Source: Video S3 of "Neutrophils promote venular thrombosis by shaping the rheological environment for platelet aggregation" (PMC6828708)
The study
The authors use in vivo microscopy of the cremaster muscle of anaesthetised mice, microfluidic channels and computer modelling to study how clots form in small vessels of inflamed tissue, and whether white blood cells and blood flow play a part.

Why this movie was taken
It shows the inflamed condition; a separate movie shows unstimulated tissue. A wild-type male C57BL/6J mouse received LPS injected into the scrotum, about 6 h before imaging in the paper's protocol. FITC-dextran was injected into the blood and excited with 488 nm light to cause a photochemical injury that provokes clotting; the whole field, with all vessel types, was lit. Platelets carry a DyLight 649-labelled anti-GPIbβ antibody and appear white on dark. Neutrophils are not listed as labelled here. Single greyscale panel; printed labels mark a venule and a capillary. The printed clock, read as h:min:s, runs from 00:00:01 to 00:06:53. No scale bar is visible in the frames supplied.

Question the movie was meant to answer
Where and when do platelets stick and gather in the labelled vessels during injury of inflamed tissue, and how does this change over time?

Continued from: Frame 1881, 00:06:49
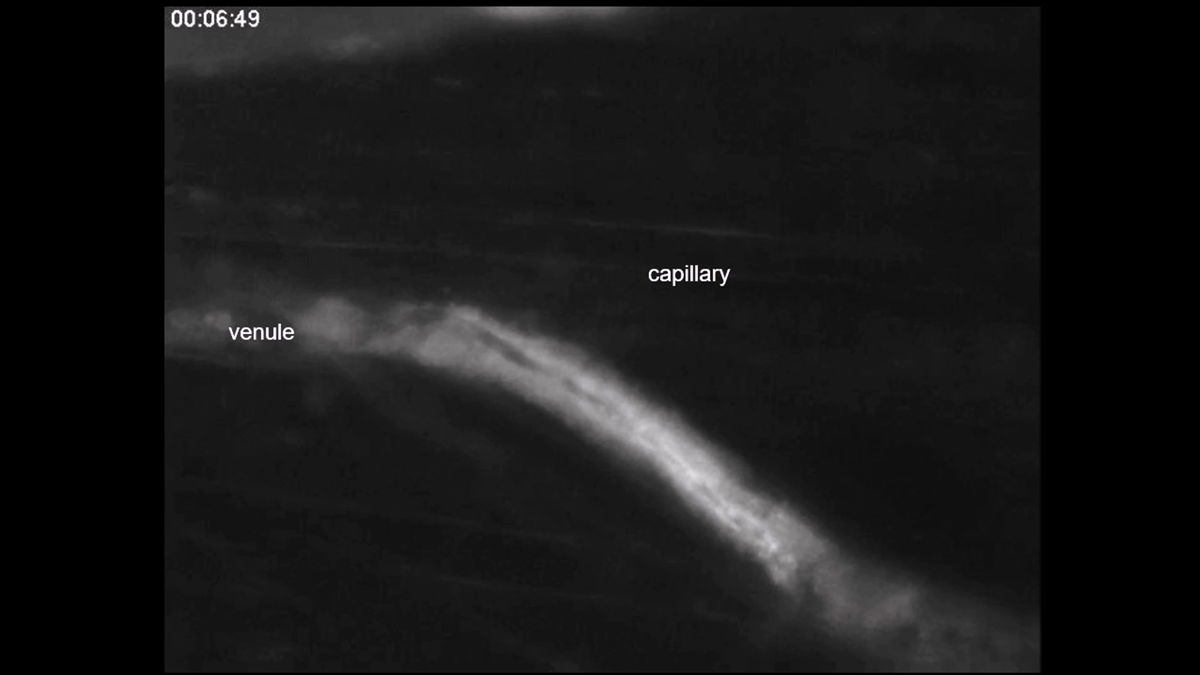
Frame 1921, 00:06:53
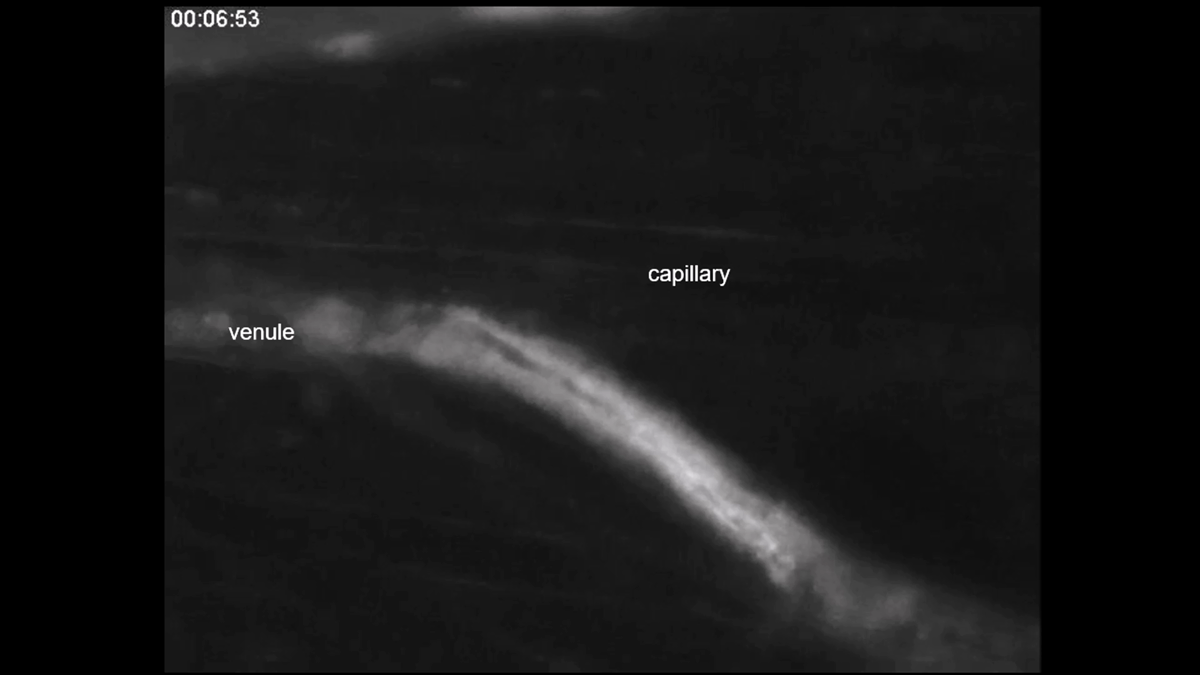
Over these last four seconds the occluding plug does not change: its outline, wall attachments and platelet-poor seam stay in place, it sheds no embolus, and nothing visibly passes along the seam. In the larger vessel at the field's edge, platelets are still active. The faint GPIbβ-positive clump brightens by about 412 s and then creeps slightly in the direction the earlier emboli took, while the neighbouring deposit's leading end extends a little the same way. Weakly held aggregates gaining platelets under drag would explain this, although a small focus change could add to the brightening. That vessel is thus probably still perfused. The recording then repeats its last image, so stillness after the clock reaches 6:53 says nothing about the tissue.

Across the movie, platelets were seen in both vessel types within seconds. Capillary aggregates formed, travelled toward the venule or, in one fine vessel, packed into a column, but only the venule was seen to build, shed and rebuild aggregates into an apparent lasting occlusion. Inflamed venular endothelium and adherent leukocytes may favour this, but neither is labelled, so their role remains untested here.

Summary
GPIbβ-labelled platelets were seen as scattered points in both vessel types within seconds (00:00:01–00:00:07), probably held by GPIbα binding von Willebrand factor on LPS-primed, light-injured endothelium. By 00:00:59 they were aggregating, probably through integrin αIIbβ3 and released ADP and thromboxane. From about 00:00:36 aggregates slid, stretched and compacted, mostly toward the venule label, as expected from drag, uneven anchorage and platelet contraction. Moving clumps merged into a large mass at the venule's bend by 00:01:11, and one capillary clump reached the venule's edge by about 00:01:47.

Deposits lined both venule walls by 00:02:13. A mass from the upstream junction then broke loose, and a large embolus left the venule between 00:02:47 and 00:02:50. Deposits rebuilt, met across the lumen from about 00:03:05 and formed an apparent plug by 00:03:47, which shed nothing visible afterward. As its signal fell, probably largely by bleaching, an internal seam appeared from about 00:04:36. In a larger vessel at the field's edge, aggregates formed and moved on repeatedly, leaving at about 00:02:34, 00:04:40 and 00:06:38.

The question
Platelets stuck in the venule and capillaries within seconds. The labelled capillary held discrete clumps (00:01:29), one of which moved to the venule's edge, while a fine vessel across the venule packed into a platelet column about two venule widths long (00:02:19). The venule first gained wall deposits, then near-continuous linings (00:02:33), and after embolization an apparently lumen-spanning plug (00:04:13), which persisted to 00:06:53.

The movie answers where and when platelets gather clearly for this venule, but only partly for capillaries. Their clumps faded with half-times of roughly 60–80 s, close to the 60 s of the venule clump near the label once it stopped growing, so bleaching could explain most of the fading; the venule brightened meanwhile as fresh platelets arrived. Platelet loss cannot be excluded. Flow and leukocytes are unlabelled and this is one field, so it cannot show complete occlusion, LPS dependence or a leukocyte role. In the study's unstimulated movie, thrombi grew mainly in capillaries and a small side vessel and then projected into the venule, whose own wall stayed almost bare for about three minutes. That fits a venular shift in inflamed tissue, but compares single fields.

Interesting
1. Capillaries may feed venular clots. A small cluster (00:00:36–00:00:41) and then a large clump slid along the capillary, and the large one stalled at the venule's edge. The movement is clear, but its contribution to the plug is uncertain. Photoactivating platelets in capillaries alone would show whether they enter the venular thrombus.

2. The upstream junction repeatedly built platelet masses, and venular shedding gave way to stability after the lumen closed. Converging flow could deliver platelets there, and falling flow could retain ADP and thrombin. The sequence is well supported, the cause is a guess. Tracking labelled red cells, and varying flow and junction geometry in microfluidic channels while blocking P2Y12 or thrombin, would test it.

3. The plug's seam suggests two wall deposits pressed together, with incomplete fusion. I am moderately confident, because saturation hid the interior and contraction may have widened the gap. Unsaturated confocal stacks with labelled fibrin, red cells and leukocytes would show what fills it, and a perfused tracer would test whether it conducts.

